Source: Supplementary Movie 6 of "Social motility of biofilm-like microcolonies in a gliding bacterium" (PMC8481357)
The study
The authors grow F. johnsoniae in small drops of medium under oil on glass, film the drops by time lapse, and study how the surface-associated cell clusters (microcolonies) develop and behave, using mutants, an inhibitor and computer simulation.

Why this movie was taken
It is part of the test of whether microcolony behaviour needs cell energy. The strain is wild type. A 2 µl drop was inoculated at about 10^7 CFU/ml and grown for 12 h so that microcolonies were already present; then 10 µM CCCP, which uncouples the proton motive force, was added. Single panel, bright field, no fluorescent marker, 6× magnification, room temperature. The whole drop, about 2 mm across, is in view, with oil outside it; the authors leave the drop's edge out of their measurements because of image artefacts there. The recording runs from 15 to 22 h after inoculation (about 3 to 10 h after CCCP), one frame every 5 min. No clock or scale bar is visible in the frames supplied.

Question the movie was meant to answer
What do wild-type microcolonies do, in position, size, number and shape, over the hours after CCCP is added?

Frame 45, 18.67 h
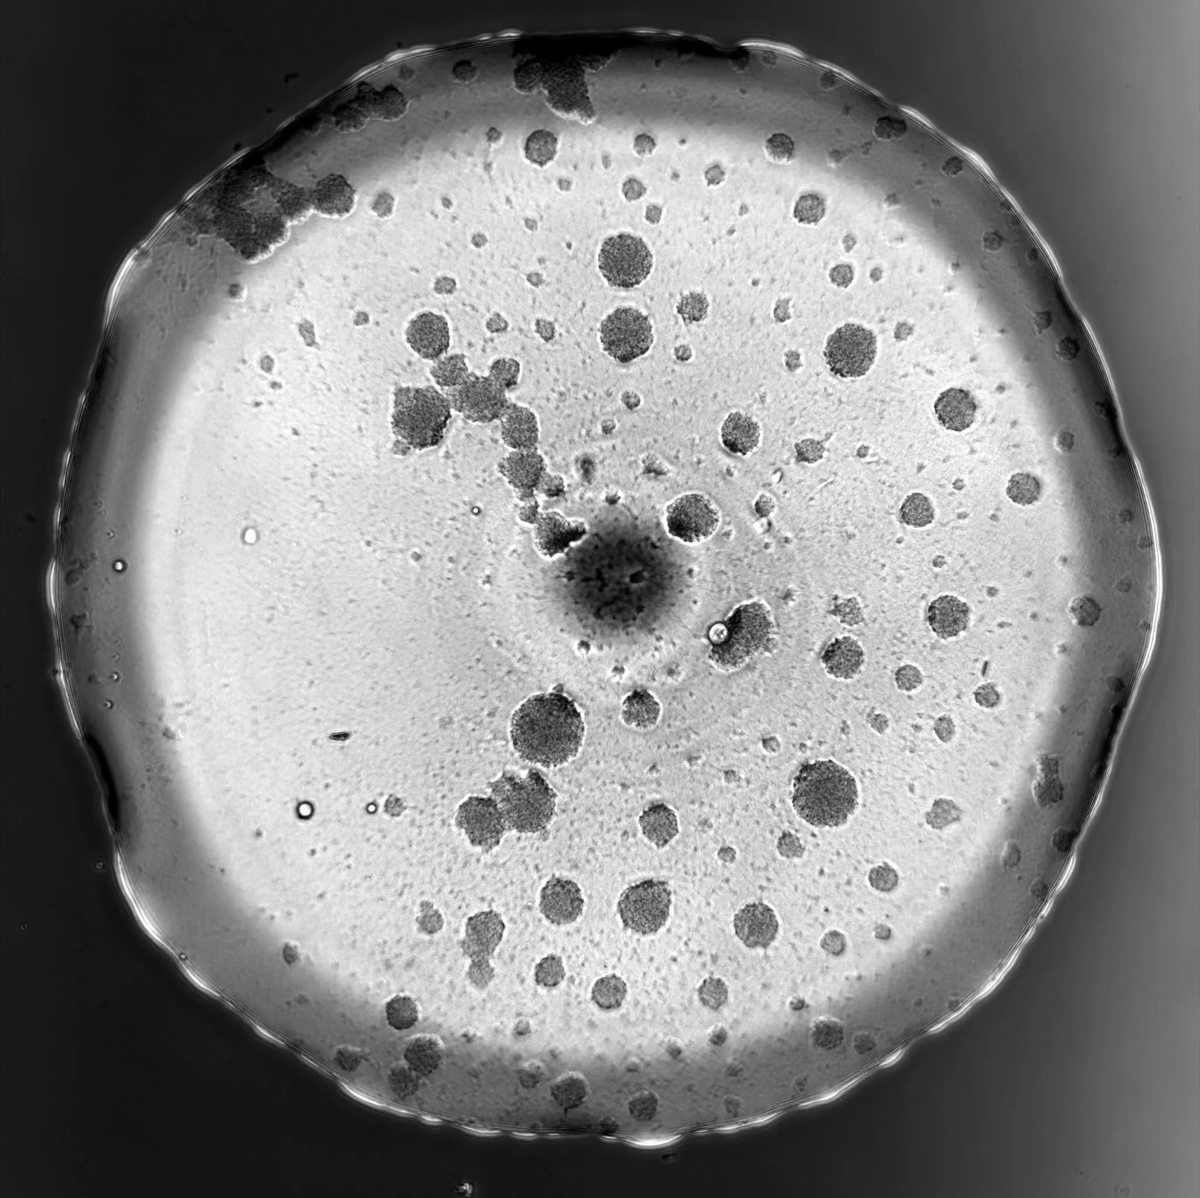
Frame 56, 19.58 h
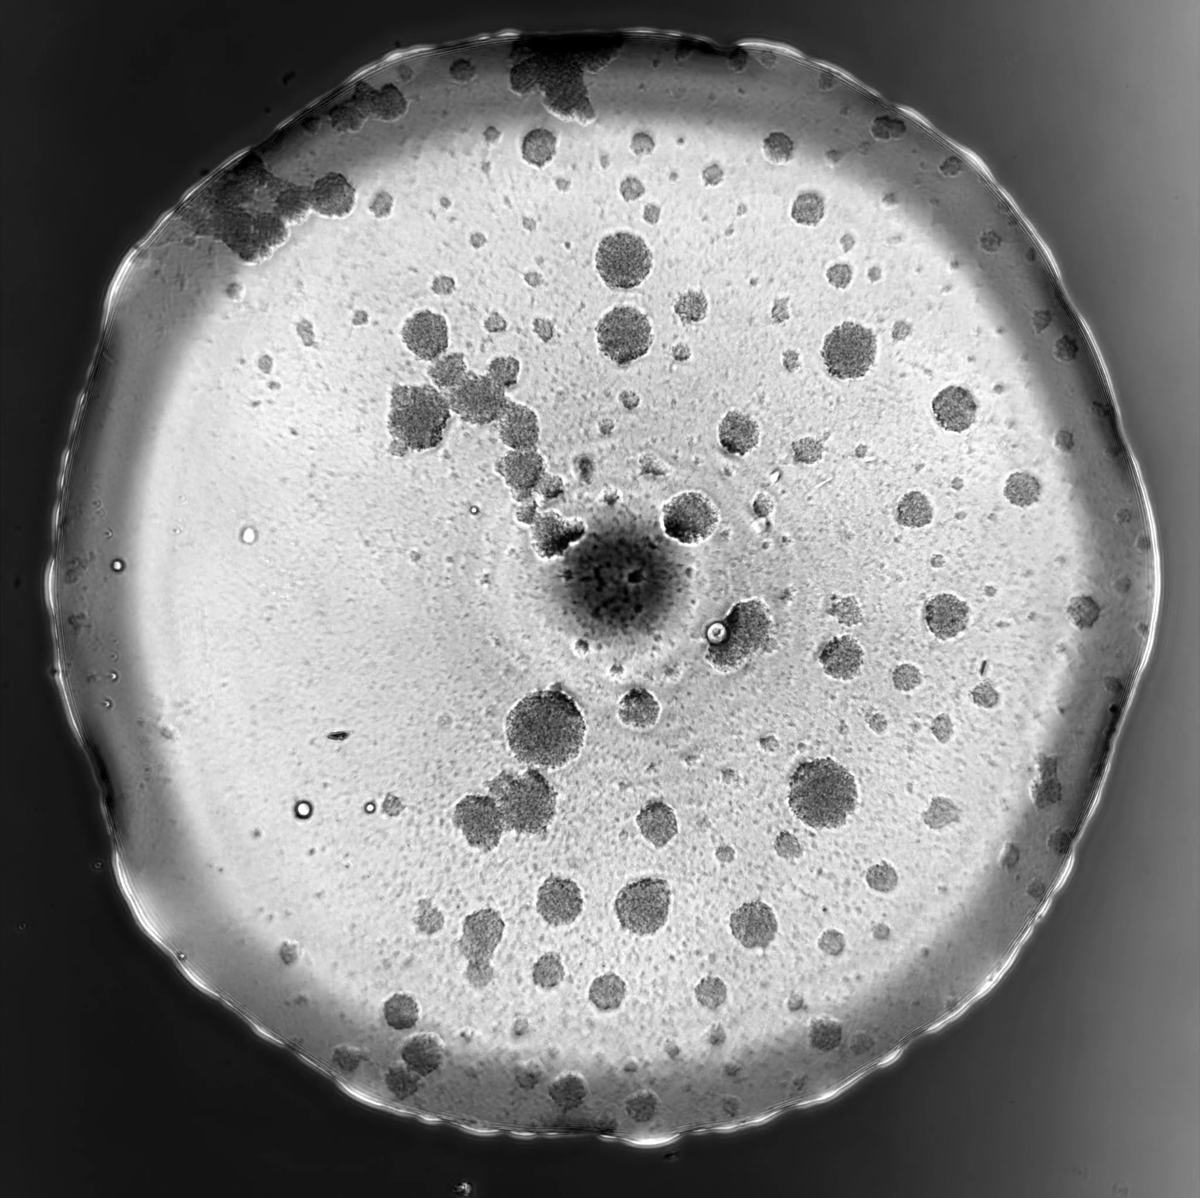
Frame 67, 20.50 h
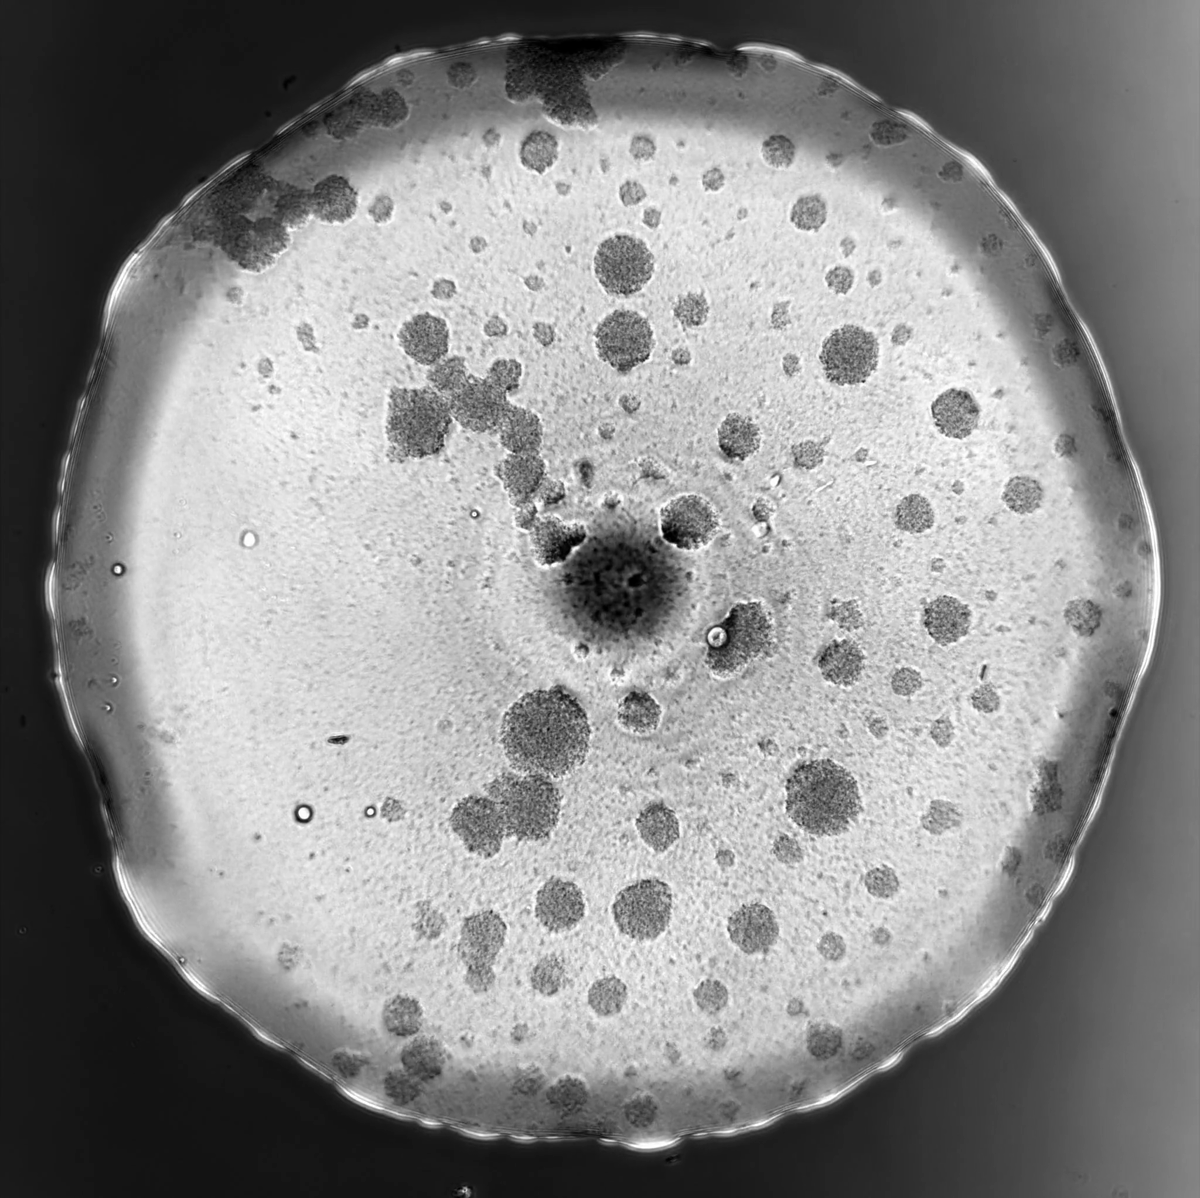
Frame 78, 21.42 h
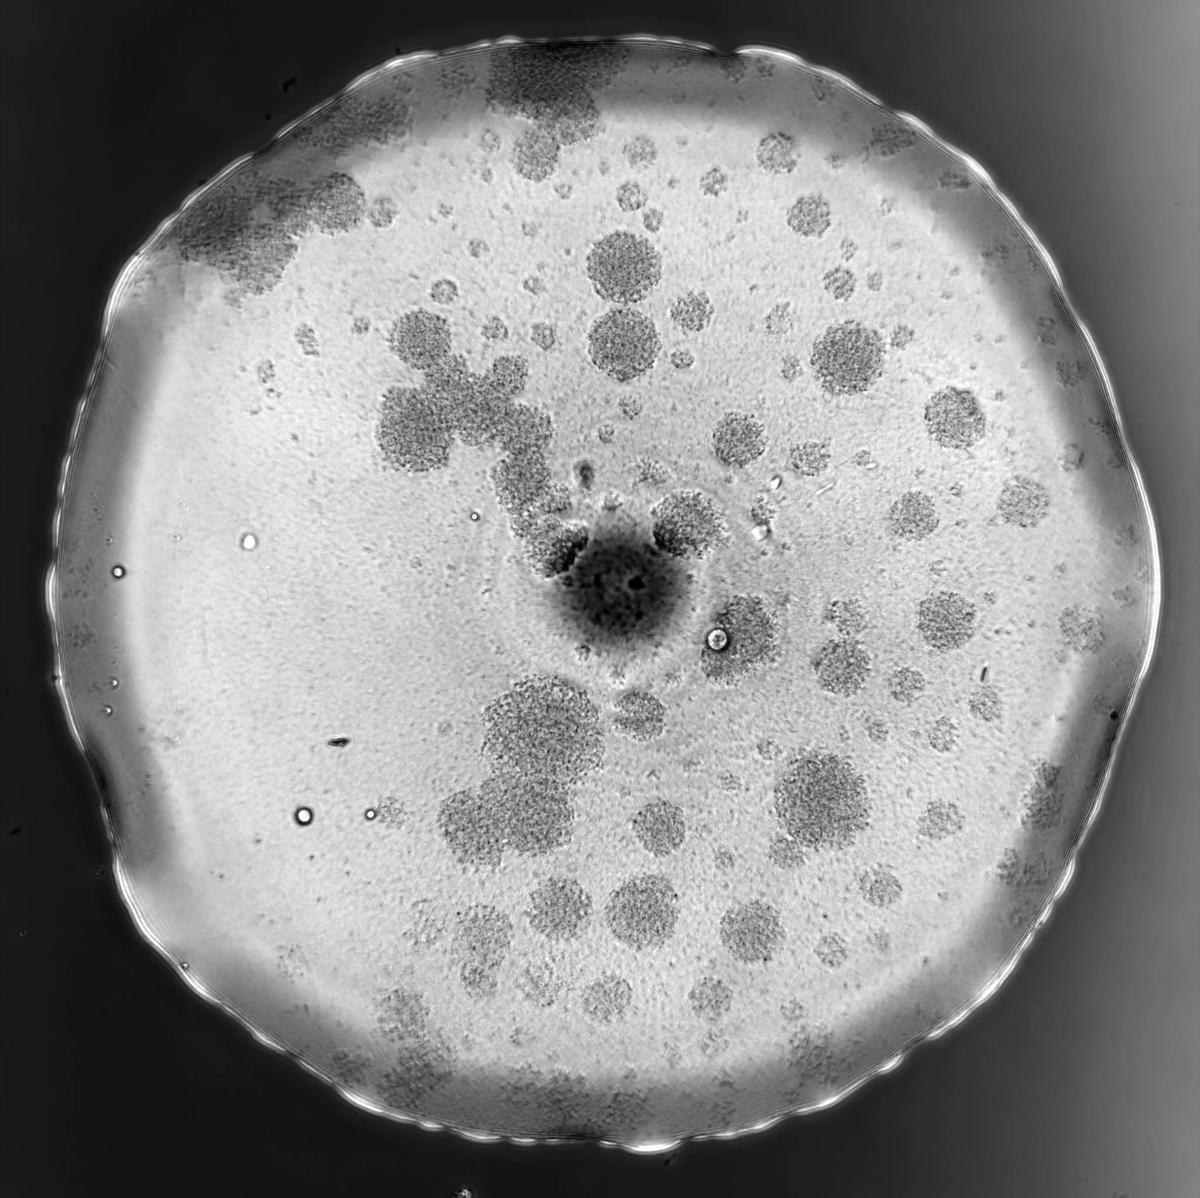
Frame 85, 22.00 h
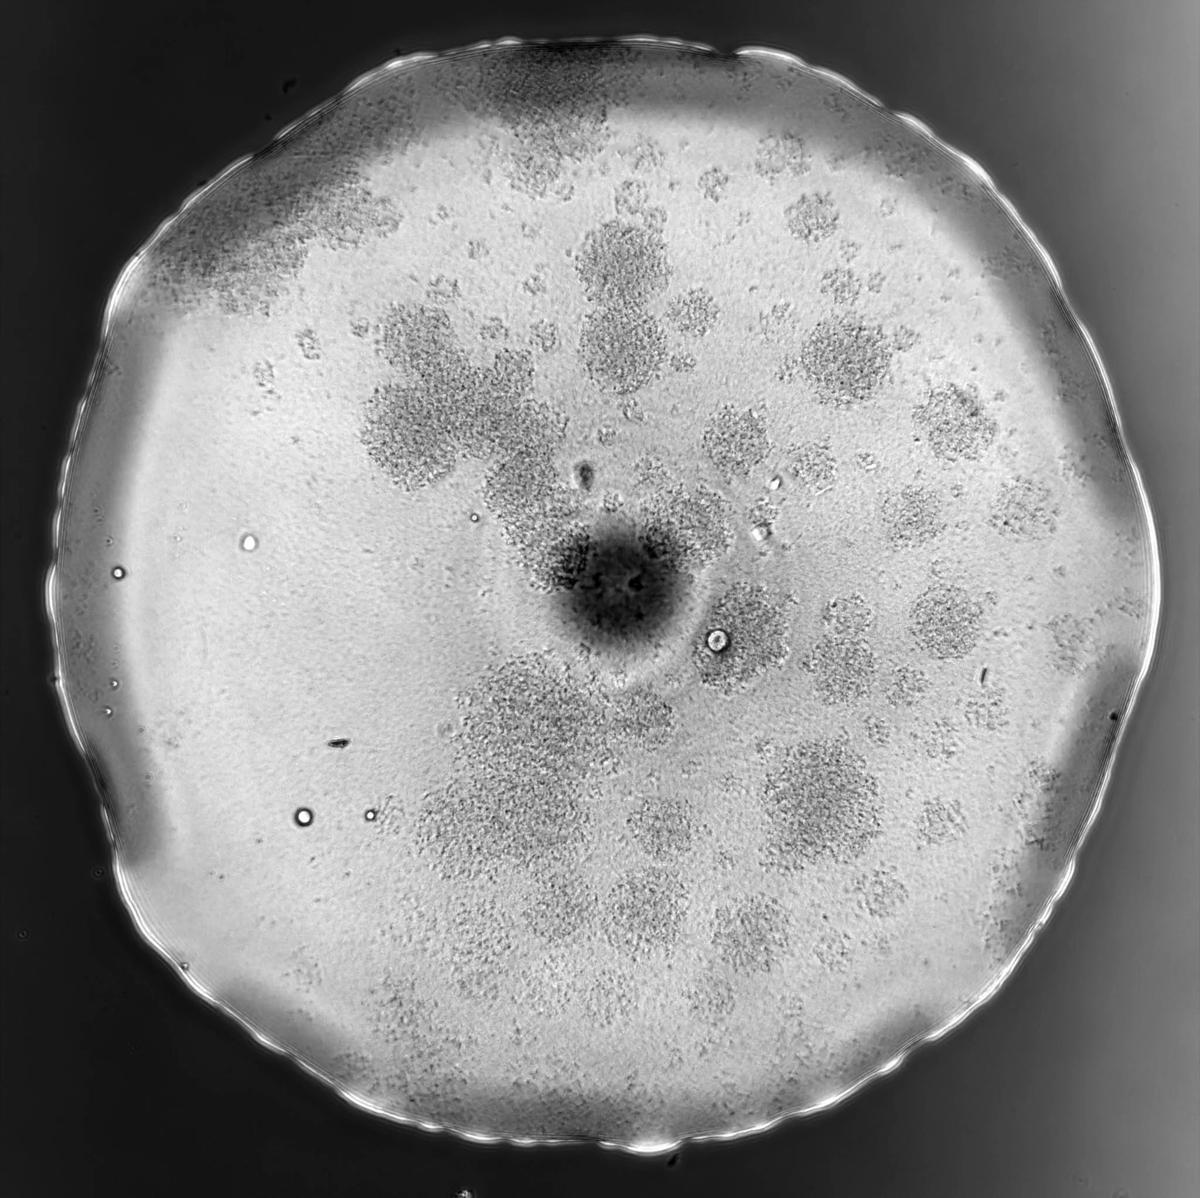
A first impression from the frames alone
Spreading accelerates, which a simple passive slump should not do. The diameters in the notes (about 135 µm at 19.58 h, 152-155 at 20.50 h, 210 at 21.42 h and 270 at 22.00 h, taking the drop as 2 mm wide) give an edge speed of roughly 0.15, then 0.5, then 0.85 µm per minute. A mound sagging under weight, or cells diffusing out of a fixed source, should slow as the mound thins and the gradients relax. Acceleration needs cohesion that keeps failing, or a driving activity that keeps rising. Examples would be cells regaining proton motive force as CCCP is lost to the oil or inactivated, or an enzyme or surfactant building up. This weakens 'passive loosening' as a complete explanation. It does not prove that gliding has recovered.

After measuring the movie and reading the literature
Bacterial clusters loosen and spread ever faster
Hours after an energy poison was added to one drop, all 34 bacterial clusters that could be measured widened in place, slowly at first and then faster; why they did so was not tested, but a gradual loss of the forces holding them together fits best.

The tests that would settle the cause (a membrane-potential signal, a second CCCP dose, matrix staining, matched drops) are not in these films, so only the movement is established here.

Flavobacterium johnsoniae builds domed clusters that later fall apart. In one drop an uncoupler, CCCP, was added at 12 h, and the first reader saw the clusters spread faster and faster near the end. They argued that this weakens a purely passive account.

The acceleration is real in this drop. In 34 of 34 measurable clusters, timed from their own onset, the radius grows at a rising rate, and a diffusive curve fits worse than an exponential. Internal texture in 12 clusters, which needs no edge, stretches 0.1% per 5 min at 17-18 h, 0.9% at 20-20.5 h and 2.7% by 21.2-21.5 h, then levels. A synthetic 3% stretch was read as 2.96%. The reader's final 0.85 µm/min is not reproduced; about 0.6 is measured, with noise.

The clusters appear to loosen as bodies. Inner and outer parts stretch by similar amounts on average, though single clusters differ, and the texture keeps much of its pattern. But uniform stretch explains only 22-60% of the correlation lost at frames 70-73, so cells also move individually or overlap in projection. Absorbance does not rise as growth would require, except for a passing rise in the largest cluster, and by the last frame it has fallen in most.

Spreading does not require CCCP. Untreated fjoh_0352 and untreated wild type both spread in place. The acceleration repeats less well: early only in untreated fjoh_0352 (6/7 clusters, then levelling), mild in fjoh_0352 with CCCP (10/11), and not shown in untreated wild type, where a diffusive fit is best in 13 of 24 on poor contrast. Timing differences between unmatched single drops cannot be assigned to CCCP.

The best account is ordinary late dispersal with cohesion that keeps failing. A body that softens with time accelerates without a motor, so the acceleration disfavours constant-strength slumping or diffusion but not passive loosening. Matrix failure, its cue and the cells' energy state are inferences, and returning motor activity is not excluded.

The paper describes late dispersal and Fig. 3a shows this drop spread at 22 h; its CCCP measurements stop at 15 h. In Pseudomonas CCCP blocked dispersal. What is left as new is the measured speeding-up in one treated drop.

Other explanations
1. CCCP wears off and gliding or other motor activity returns (about 0.15). For: texture frozen at 17-19.5 h (0.94-0.99) moves again from 20 h, and 40-78% of the correlation lost at frames 70-73 is not explained by stretch. Against: cluster centres stay in place by eye, neighbours only overlap as they widen; untreated WT also freezes and re-loosens with no CCCP to lose. Not excluded: membrane potential unmeasured.
2. A secreted enzyme or surfactant builds up (about 0.3 as the specific cause; overlaps with the best explanation). For: narrow onset spread and near-exponential rise. Against: no direct evidence; fjoh_0352 + CCCP loosens only about 1.3-fold by 22 h.
3. Osmotic swelling (0.1). For: inner and outer strain similar. Against: equilibration should slow. Projection cannot separate it from flattening.
4. Drop thinning squeezes the mounds (0.05). Against: 10% onset is later away from the centre (rho 0.42, p=0.012).
5. Growth (under 0.05). Against: absorbance flat or falling in 11/12; the largest cluster rises to 1.25 then returns to 1.01.
6. Edge, focus or contrast artefact (under 0.05 for the whole effect). Against: threshold-free strain and the synthetic control. It does affect the final frames.

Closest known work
Nearest: PMC8481357 (source, opened): same organism and same late dispersal. Left as new: the measured acceleration and stretch in one CCCP-treated drop.
PMC3419228 (opened): starvation dispersal of P. aeruginosa is blocked by CCCP (8% against 53% biomass lost after 1 day). Same drug; opposite outcome, measured as biofilm opacity rather than cluster width.
PMC5383330 (opened): rapid, synchronized dispersal of N. meningitidis microcolonies by lactate; discusses earlier dispersal through PMF depletion. Same kind of shared cue; pili, tens of minutes.
PMC11695861 (opened): V. cholerae cell-matrix attraction turns to repulsion with age and aids dispersal. Similar cohesion idea; no uncoupler, different matrix.
PMC7768729 (abstract only): V. cholerae dispersal needs signalling, matrix enzymes, motility.
PMC7918930, PMC8269157 (abstracts only): F. johnsoniae biofilm spreading on agar by SprB gliding.
PMC8986121 (abstract only): F. johnsoniae gliding and secretion need the PMF.

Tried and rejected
Half-maximum against fixed-contrast edges: both accelerate, the fixed one fails at the end. Slowing after own onset, the reader's refutation test: 0 of 34. Size-ordered start: the largest cluster leads at 20-20.5 h (1.45% against 0.87%), no general relation. Absence of spreading in untreated drops: rejected. An earlier statement of mine, that stretch explains most of the lost correlation, was wrong: 22-60% at frames 70-73. Absorbance conservation holds for a minority by frame 85. fjoh_0352 + CCCP moved and changed brightness before about 18 h, so only later frames were used. Early shrinkage at 15-16.5 h was not pursued. Movies 2, 5, 7, 9, 10 not opened.

